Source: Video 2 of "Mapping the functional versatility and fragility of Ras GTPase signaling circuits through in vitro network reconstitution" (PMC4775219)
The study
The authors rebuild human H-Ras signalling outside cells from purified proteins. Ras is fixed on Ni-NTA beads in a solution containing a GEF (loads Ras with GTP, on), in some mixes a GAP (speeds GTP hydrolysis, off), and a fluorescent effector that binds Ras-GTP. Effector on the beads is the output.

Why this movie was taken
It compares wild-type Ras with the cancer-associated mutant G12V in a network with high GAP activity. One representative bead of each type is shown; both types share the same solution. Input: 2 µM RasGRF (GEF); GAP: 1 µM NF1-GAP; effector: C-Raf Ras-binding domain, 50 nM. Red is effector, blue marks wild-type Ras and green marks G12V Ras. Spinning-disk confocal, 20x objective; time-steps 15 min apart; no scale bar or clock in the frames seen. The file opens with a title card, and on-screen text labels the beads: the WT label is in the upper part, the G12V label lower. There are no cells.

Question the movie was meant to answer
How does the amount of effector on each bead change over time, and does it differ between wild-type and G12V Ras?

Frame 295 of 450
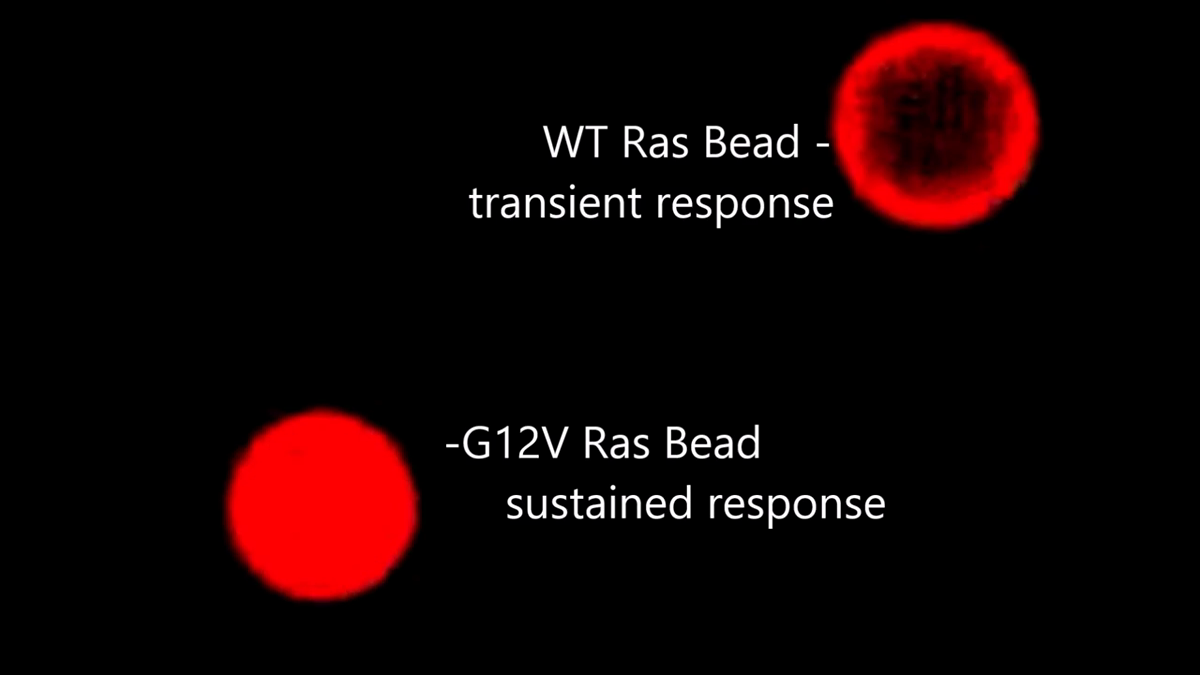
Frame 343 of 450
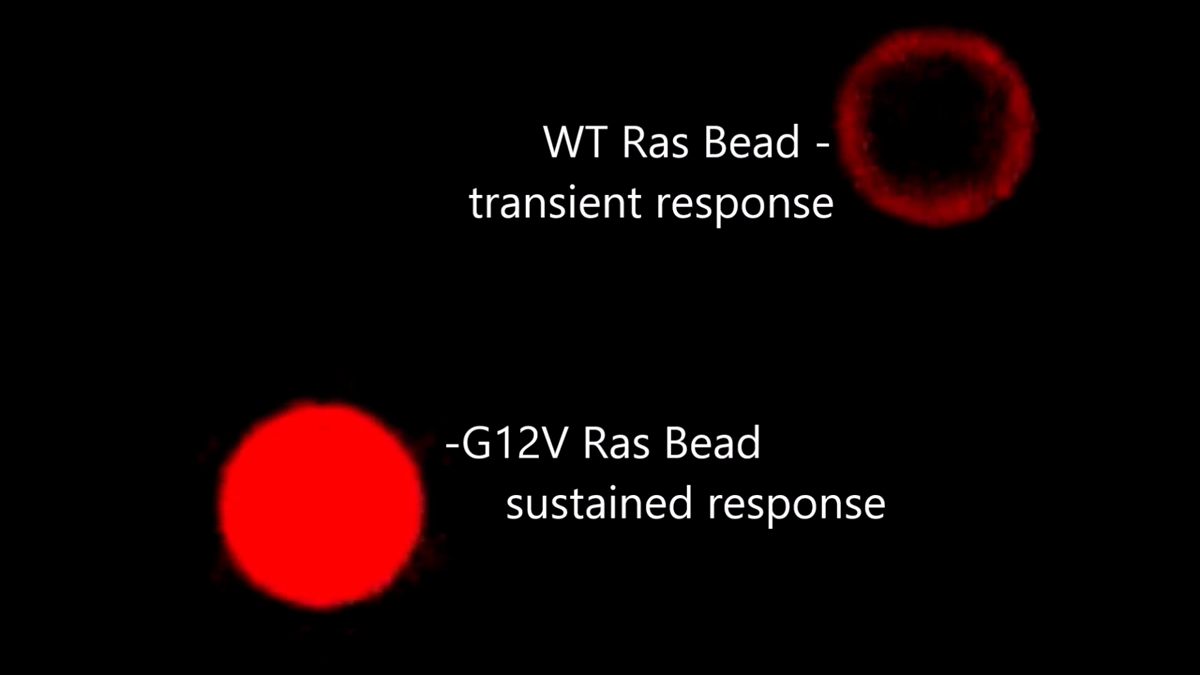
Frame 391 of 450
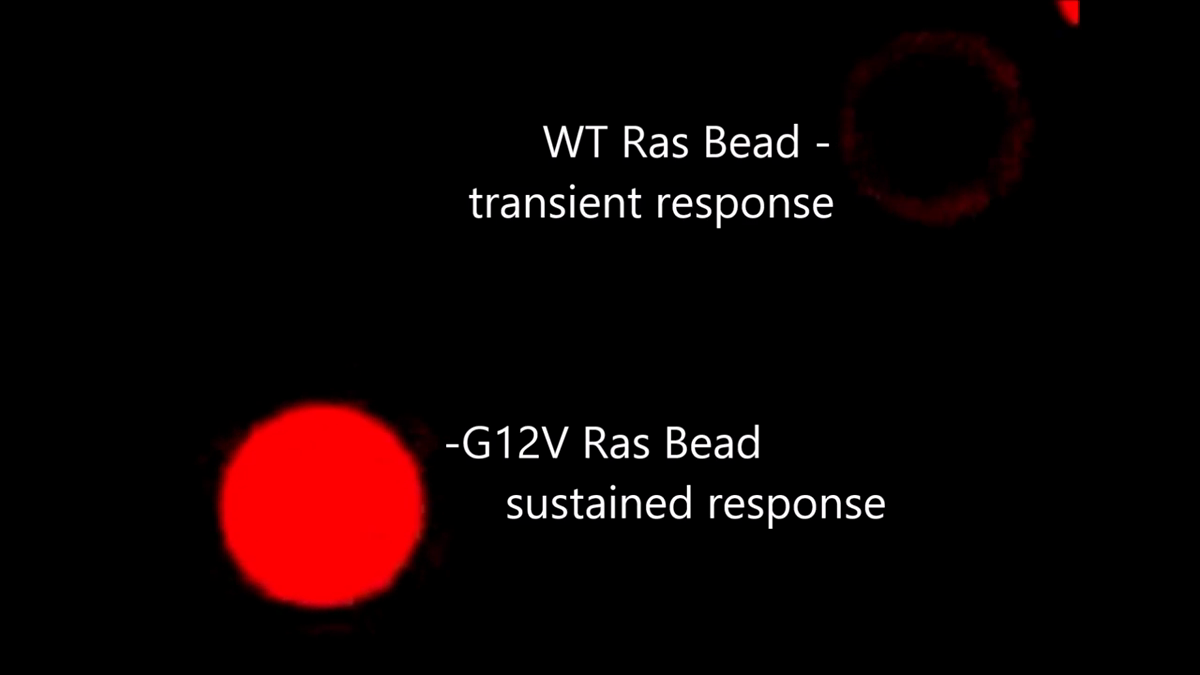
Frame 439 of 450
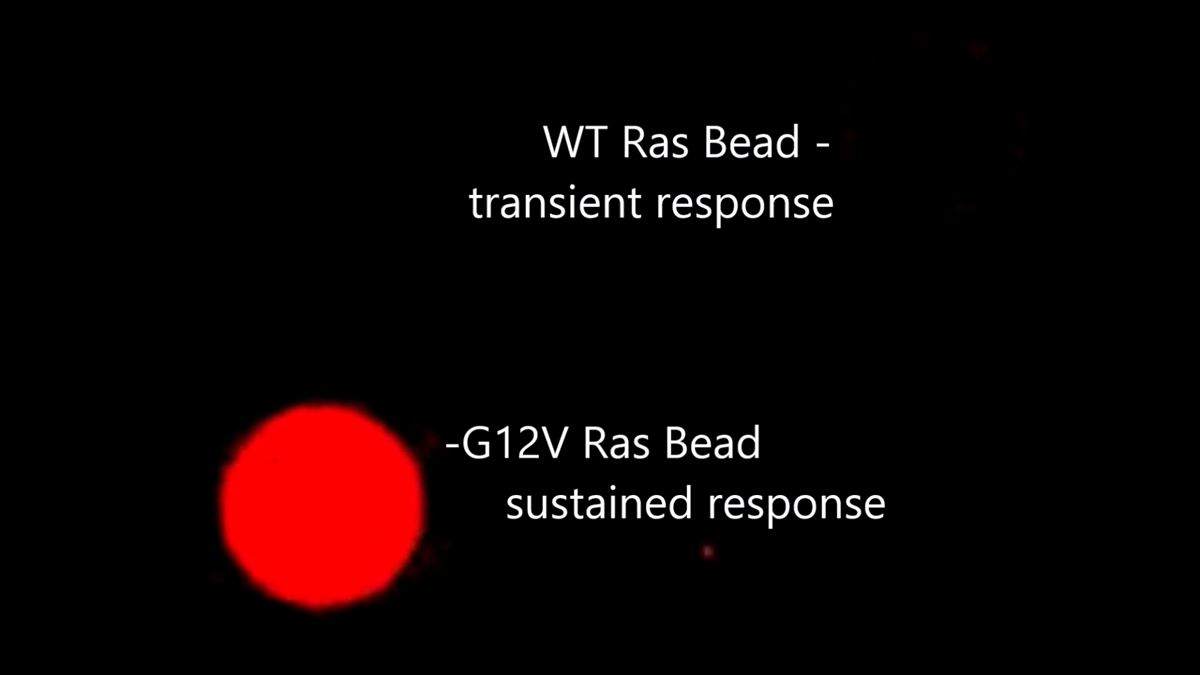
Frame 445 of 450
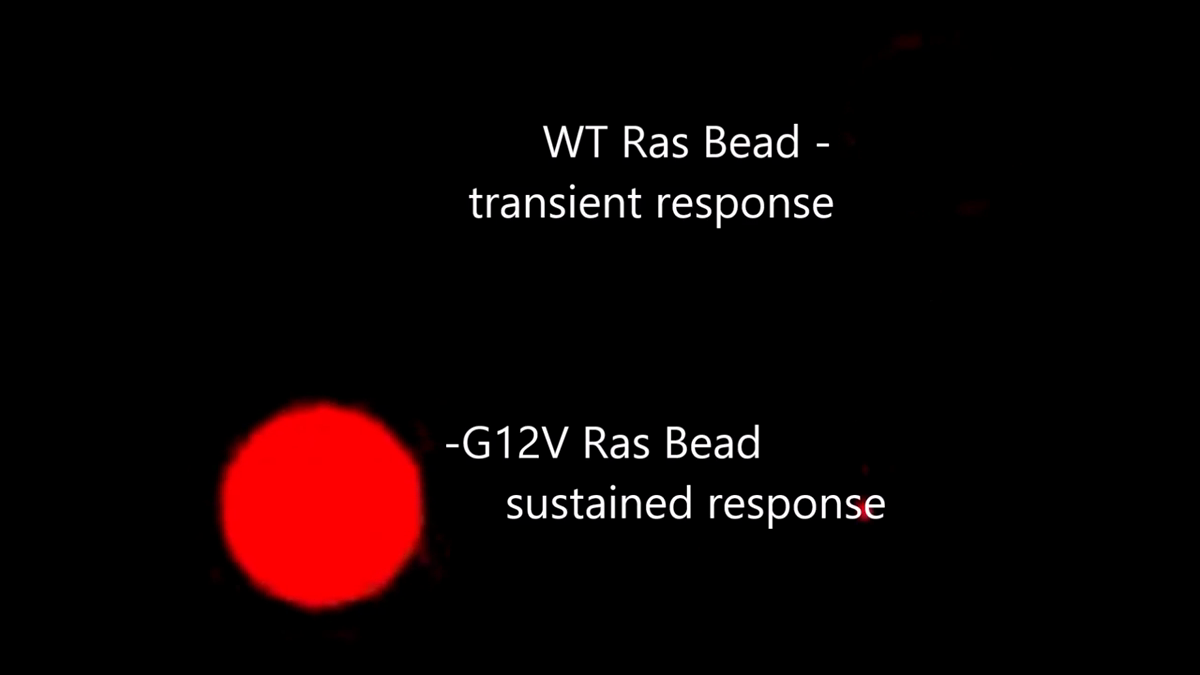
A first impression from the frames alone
G12V stays on while wild-type falls, which sits awkwardly with simple GTP depletion. Seen: G12V stays at display saturation with almost constant apparent width while wild-type falls to traces. Established: RasGRF can exchange nucleotide on G12V too, so a solution rich in GDP should also lower G12V-GTP. Inference: active G12V may exceed the 50 nM effector supply, so its output could stay flat while its GTP-bound fraction falls. Excess G12V would also hold free effector low and deepen the wild-type loss. The mutant could thus look sustained while part of it is inactivating, and could steepen the wild-type shutdown in a shared mix. Saturation prevents this movie from deciding.

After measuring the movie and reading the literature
Flat mutant Ras signal may reflect scarce effector
The cancer-mutant Ras bead stays bright while the normal bead fades, as the paper already plots; because the reporter protein is probably scarce, this steady signal cannot prove the mutant stays fully on, but nobody has tested whether it really switches off.

A cell reads Ras through effectors, so the question is whether a steady effector signal means steady Ras activity. One point comes first: whether G12V loses GTP was not tested by any experiment I found, and the movies cannot test it.

In this movie the one wild-type bead peaks at the third visible 15-minute step, falls to 24% of peak by frame 351 and almost vanishes. The one G12V bead is at the top of the display from frame 297 onward. Its width is not quite constant, but the edge measure failed its check on two Movie 1 beads, so I infer nothing from it. Without GAP, wild type loses only about 8%. The paper plots unclipped averages: G12V climbs for six hours and holds, while wild type pulses. All three mutants tested behave this way. The observation is therefore already published and its main cause is ordinary resistance to GAP.

The first inference, that scarce effector could hide falling Ras-GTP, is supported for wild type by one titration: nearly flat at 50 nM effector, but about 15 times higher and falling to about 30% when effector is plentiful. The authors explain this by slow equilibration. My run of their scheme adds effector exhaustion: Ras-GTP ended at 54% of peak at every Ras dose, while output kept 55 to 99% as Ras rose. GEF is a fixed rate in that model, so a Ras-to-GEF ratio cannot cause its flattening.

Several results go against extending this to G12V. Imposed mutant loss was clearly hidden at only one of four simulated doses, and not at the 10 nM Ras the authors model. Their crude surface density implies too little Ras to exhaust the effector, unless much sits inside the beads. GTP is stated to be in vast excess. In three of three GAP-free wells wild type declines more than its mutant neighbour, which points to hydrolysis and away from a failing shared solution. In the other direction, every mutant curve dips slightly late, so a small shared loss remains possible.

The second inference, that mutant beads steepen wild-type shutdown, fits one of three mutants. Wild type ends lower beside G12V, but higher beside G12C and Q61L, which bind more effector. The titration described without mutant beads already shows the pulse. Simulation still allows a late effect.

What remains is a caution: flat output at 50 nM effector cannot certify constant G12V-GTP. G12V in excess effector, with single-type and mixed wells, would decide.

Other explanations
1. GTP depletion with rising GDP, as main cause of WT decay (about 8%). Against: 5 mM GTP in the initiation mix, called essentially infinite; mutants in the same wells barely fall in 6 of 6 curves. Caveat: effector limitation weakens the mutant control; nucleotide unmeasured.
2. Mutant beads take up effector and deepen WT loss (material in the G12V well: about 20%). For, 1 of 3 mutants: WT ends at about 3% beside G12V against about 22% in a WT titration described without mutant beads. For, indirectly: mutant plateaus are 5, 14 and 21% higher with GAP (WT off) than without; simulations with similar gains allow a 2- to 5-fold lower WT endpoint. Against, 2 of 3 mutants: WT ends at about 29% beside G12C and 40% beside Q61L, although these bind more effector. WT peak relative to no GAP is 16, 20 and 20% in mixtures, 20% in the titration. By-eye values from separate experiments; mixed evidence.
3. Refractory post-hydrolysis WT state, the authors' choice (about 50% as the cause of overshoot). Fits the WT pulse and mutant contrast; identity unknown. Compatible with limiting effector.
4. Display saturation alone (about 5%). True of the movie, but Fig. 3C plots an unclipped plateau.
5. Bleaching, focus drift or Ras leaching as the cause of WT loss (under 3%): G12V beside it and both Movie 1 beads remain. May explain the small late dips.

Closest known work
Nearest: PMC4775219, the source (opened). Same: the G12V/WT contrast, and effector concentration hiding WT Ras-GTP changes. Left as new: only the untested extension of masking to G12V, shared-effector draw between beads, and my simulation point that its model flattens by effector exhaustion.
PMC8087108 (opened in part). Same: downstream load and sequestration reshape a cycling signal's output. Differs: theory of a phosphorylation cycle, no Ras mutants.
PMC13108886 (opened in part). Same: a G12V-equivalent Ras with transient and sustained outputs and competing effectors. Differs: fission yeast; two effectors compete for one Ras, not two Ras pools for one effector.
Eight searches showed no title or abstract testing masked G12V-GTP loss; only openly licensed papers were covered.

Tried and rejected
Skirt of the saturated G12V bead as an unclipped proxy: failed its check on 2 of 2 Movie 1 beads.
A simple bound on effector sharing from the 5-21% higher mutant plateaus: I first read it as limiting the draw on WT to about a fifth; simulation showed similar gains allow a 2- to 5-fold lower WT endpoint. Withdrawn.
WT radial profile in the main movie (repeated) used an off-centre position; replaced by a whole-bead sum about a fitted centre.
Masking at the paper's own modelled 10 nM Ras: absent (85% output, 85% GTP).
Figure values are by-eye; bead numbers per well are unknown; units may differ between figures.

